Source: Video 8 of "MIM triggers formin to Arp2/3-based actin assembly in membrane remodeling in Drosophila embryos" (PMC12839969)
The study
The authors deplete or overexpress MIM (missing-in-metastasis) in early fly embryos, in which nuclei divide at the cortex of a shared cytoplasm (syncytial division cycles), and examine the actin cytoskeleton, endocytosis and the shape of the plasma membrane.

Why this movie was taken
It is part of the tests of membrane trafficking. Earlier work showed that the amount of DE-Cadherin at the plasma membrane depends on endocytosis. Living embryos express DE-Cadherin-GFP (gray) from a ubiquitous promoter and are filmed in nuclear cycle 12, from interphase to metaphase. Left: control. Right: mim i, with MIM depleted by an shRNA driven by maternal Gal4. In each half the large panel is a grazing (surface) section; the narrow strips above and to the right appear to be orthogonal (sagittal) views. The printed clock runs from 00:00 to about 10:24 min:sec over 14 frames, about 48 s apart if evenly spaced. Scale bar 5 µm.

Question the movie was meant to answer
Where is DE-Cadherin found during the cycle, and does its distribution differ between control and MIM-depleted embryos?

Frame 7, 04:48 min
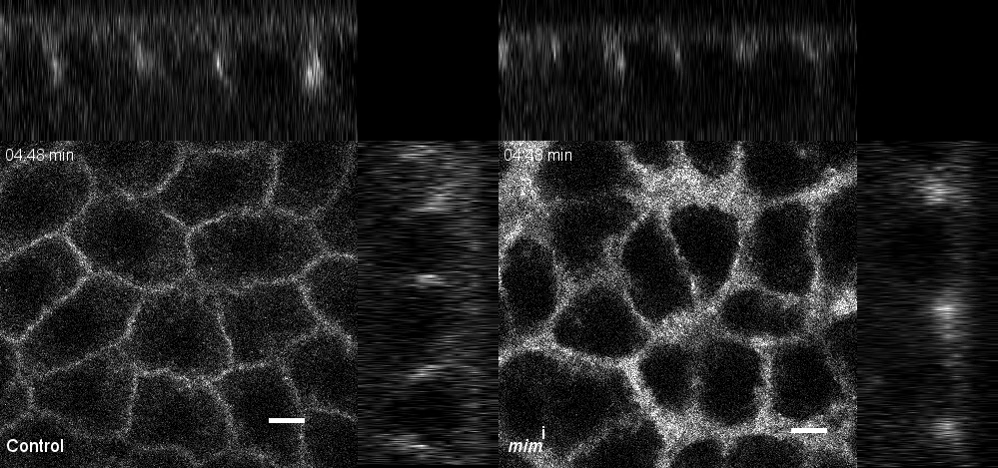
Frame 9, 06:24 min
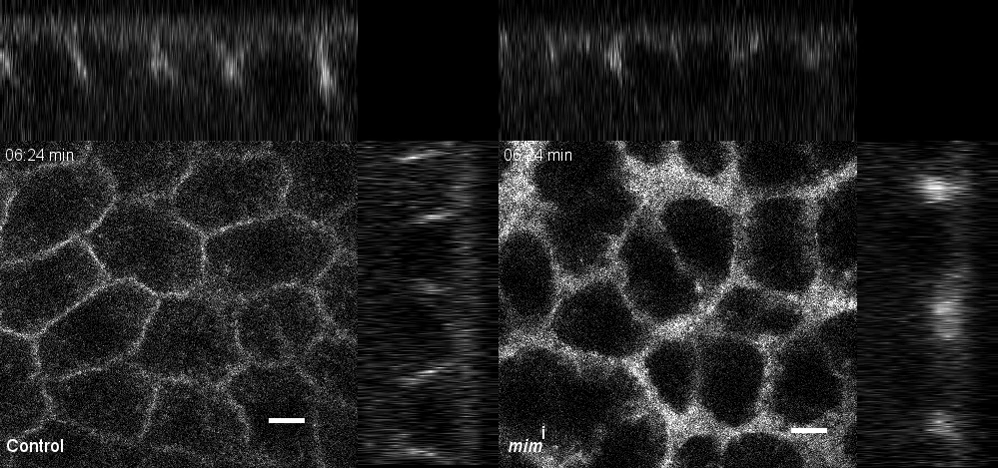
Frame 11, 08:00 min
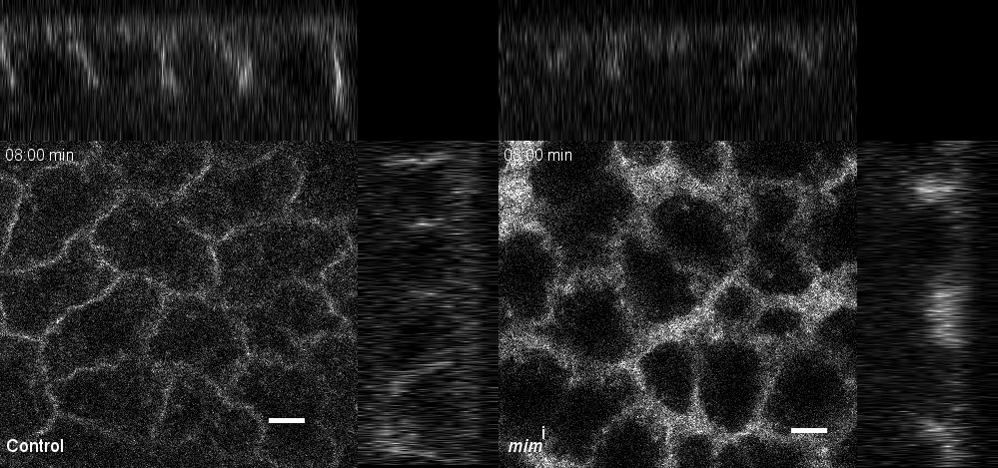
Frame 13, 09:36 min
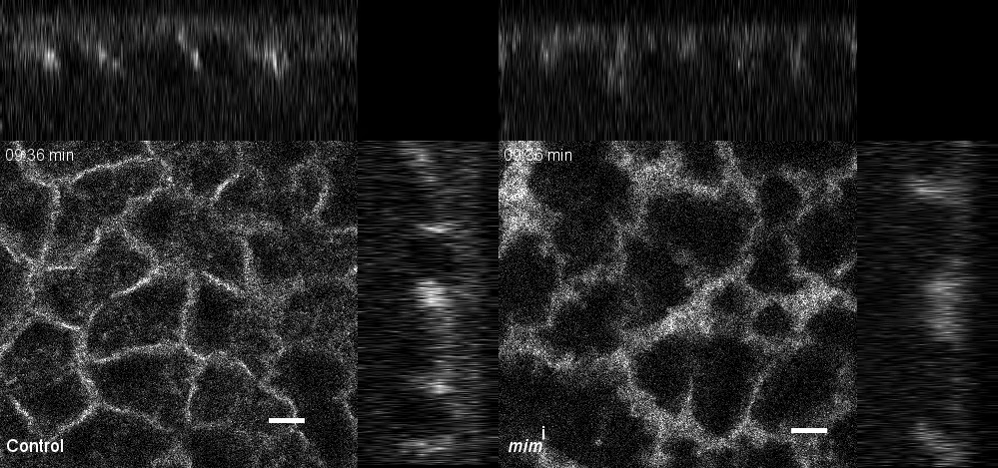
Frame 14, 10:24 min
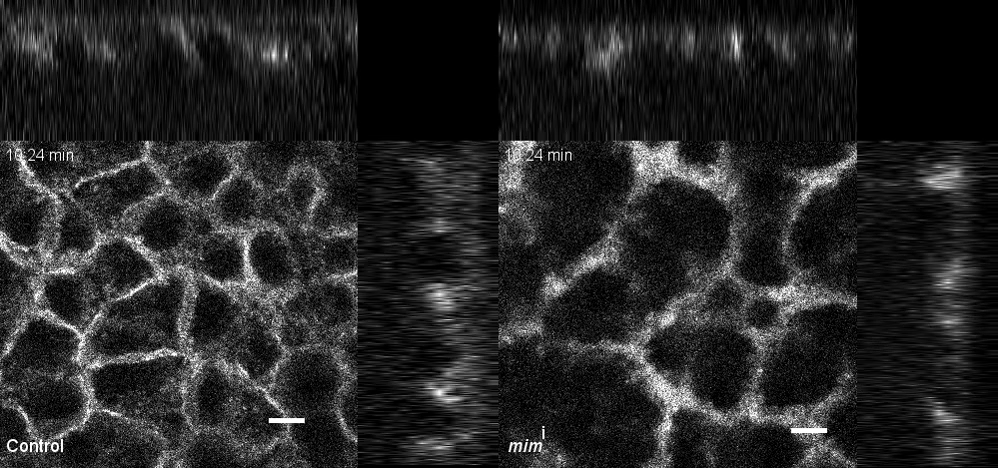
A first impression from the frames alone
A furrow sharpens just before it fails, and opens from one end. Seen: the lower partition is hazy early, is sharp and thin at 07:12-08:48, and at 09:36 survives as a spur attached only at its lower end. Its upper end, facing the slanted cadherin zone, has lost contact. At 10:24 the spur is nearly gone. Other borders of the same two territories stay continuous. Inference: failure may start where a thin sheet joins a broad zone and run along the sheet like an unzipping edge. Thinness would then mark a stretched or poorly supplied sheet, not a healthy furrow.

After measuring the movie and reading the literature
A membrane wall fades from one end
In one fly embryo lacking the protein MIM, one membrane wall between two neighbouring nuclear territories fades from one end within a single 48-second frame gap; its depth was never imaged, so whether it opened sideways or simply became too shallow for the imaged plane is untested.

The test that would decide this finding could not be run. The orthogonal views do not cut the wall in question, so its fate above and below the imaged plane is unknown.

In a fly embryo before cellularization, membrane furrows rise between nuclei each cycle and shrink back as mitosis ends. The first reader saw one furrow in the MIM-depleted embryo sharpen, detach at its upper end and vanish, and proposed unzipping from a broad cadherin zone.

What is seen: a graded loss in one wall, between two frames. Against its flanks, the sheet kept 34% of its earlier signal at the top and 97% at the bottom at 09:36. The top fifth then equals the background test; the second fifth is still detectable. Most of the neighbouring right border held its signal.

Several details change the reading. The top had been the weak end for minutes. Narrowing was modest, confined to the lower half, and the narrowest part was the brightest and longest-lived. At 10:24 the lower part is still measurable. The right border also faded at its top end in frames 10-13 and was strong again in frame 14, so apparent end loss in one plane can reverse.

The broad-zone idea has no clear support. Both ends join broad zones of similar thickness, and until frame 12 the surviving end joined the brighter one. In the upper pair, whose partition also fades, the remnant appears to lie by the slanted zone, but segment values there are too noisy to give a direction.

What is inferred: shallowing. In the one partition that the orthogonal view cuts, deep signal falls several-fold from frame 4 to frame 12 and signal nearer the surface falls less. This is imperfect: by frame 12 no distinct peak remains near the surface, and in frame 13 a peak is back. The paper plots shorter furrows after MIM depletion, and the control is leaving mitosis by the last frames. I put shallowing at about 60%, with local breakage and a focal effect as the main rivals. Cause and mechanism are untested.

The source paper's searched text does not mention opening of a single partition, and its stills stop at 06:30. Selective furrow loss is already known: in Bitesize-depleted embryos furrows form normally, then break and recede in metaphase while neighbours stand at full length. Only the end-first direction is left as new, and it rests on one of two fading walls, in one embryo, over 48 seconds. I rate it an ordinary new instance, of low interest.

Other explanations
A. Premature local breakage and recession of one sheet, as in Btsz depletion (about 18%). For: most of the neighbouring border holds; published precedent. Against: loss at all depths is not shown. Untested for the lower sheet.
B. In-plane unzipping from a broad-zone junction (about 8%). For: graded loss from that end, 1 sheet, 1 interval. Against: no free edge tracked; both ends join broad zones (42-69 px thick) and until frame 12 the surviving bottom end joins the brighter one (94-129 versus 82-88; reversed in frame 13, 70 versus 77); in the upper pair the visible remnant is at the slanted zone, although its segment values are noisy.
C. Tilt, stage or focal shift (about 10%). For: the right border's top-end loss reverses in frame 14, when the image jumps; a local 4.4 px shift at frames 12-13; one depth match puts frame 12 at row 52 against 58 and 59 on either side. Against: the other depth match gives 59, 57, 58 for frames 11-13, frames 11 and 13 agree in both, and the global shift at 12-13 is under 2 px.
D. DE-Cadherin redistribution without membrane loss (about 4%). Untestable: no separate membrane marker.
'Thin means poorly supplied': goes against it in this 1 sheet, since the narrowed lowest part is the brightest and longest-lived. GFP brightness is not supply, and tension is unmeasured.

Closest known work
Nearest: PMC10153138 (opened). Bitesize RNAi, cycle 12, live actin marker: furrows form normally, then break and recede during metaphase while neighbours are at full length; missing furrows counted (7 control, 10 RNAi embryos, p = 0.0007), with orthogonal views. Same: normal formation, then selective loss of one furrow. Differs: gene, marker, and the passages read give no end-to-end direction. Left as new: only the end-first direction, in 1 sheet over 1 interval.
PMC4359736 (opened, passages): dynamin in metaphase furrows; normal ingression and regression (anaphase), DE-Cadherin-GFP as endocytic cargo. No single-partition opening in the passages read.
PMC5786337 (opened, passages): ingression, stabilization and retraction timing; small interruptions in shallow furrows after alpha-amanitin and in zelda mutants. Direction not described.
PMC8149123 (opened, passages): actin cap regulators; transient furrows that regress. Background.
PMC2483530 (Nuf and furrow integrity): could not be opened; known here only by title.

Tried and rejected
Maximum-picking contrast: upper segments overlap its null, so replaced by a line fit with flanks. Lower partition in the orthogonal strips: neither cuts it. Exact plane matching: moderate correlations (0.54-0.87), depth approximate. Direction in the upper pair: hand-set end points on a rotating sheet; frame 12 is 5/30/31/18/13 and frame 13 is 27/44/31/13/4 top to bottom, so no direction is claimed and the frame 13 values go against a remnant at the lower end. tGPH movies: viewed, not measured. Literature searches returned no paper on end-first unzipping, but search titles and abstracts only.

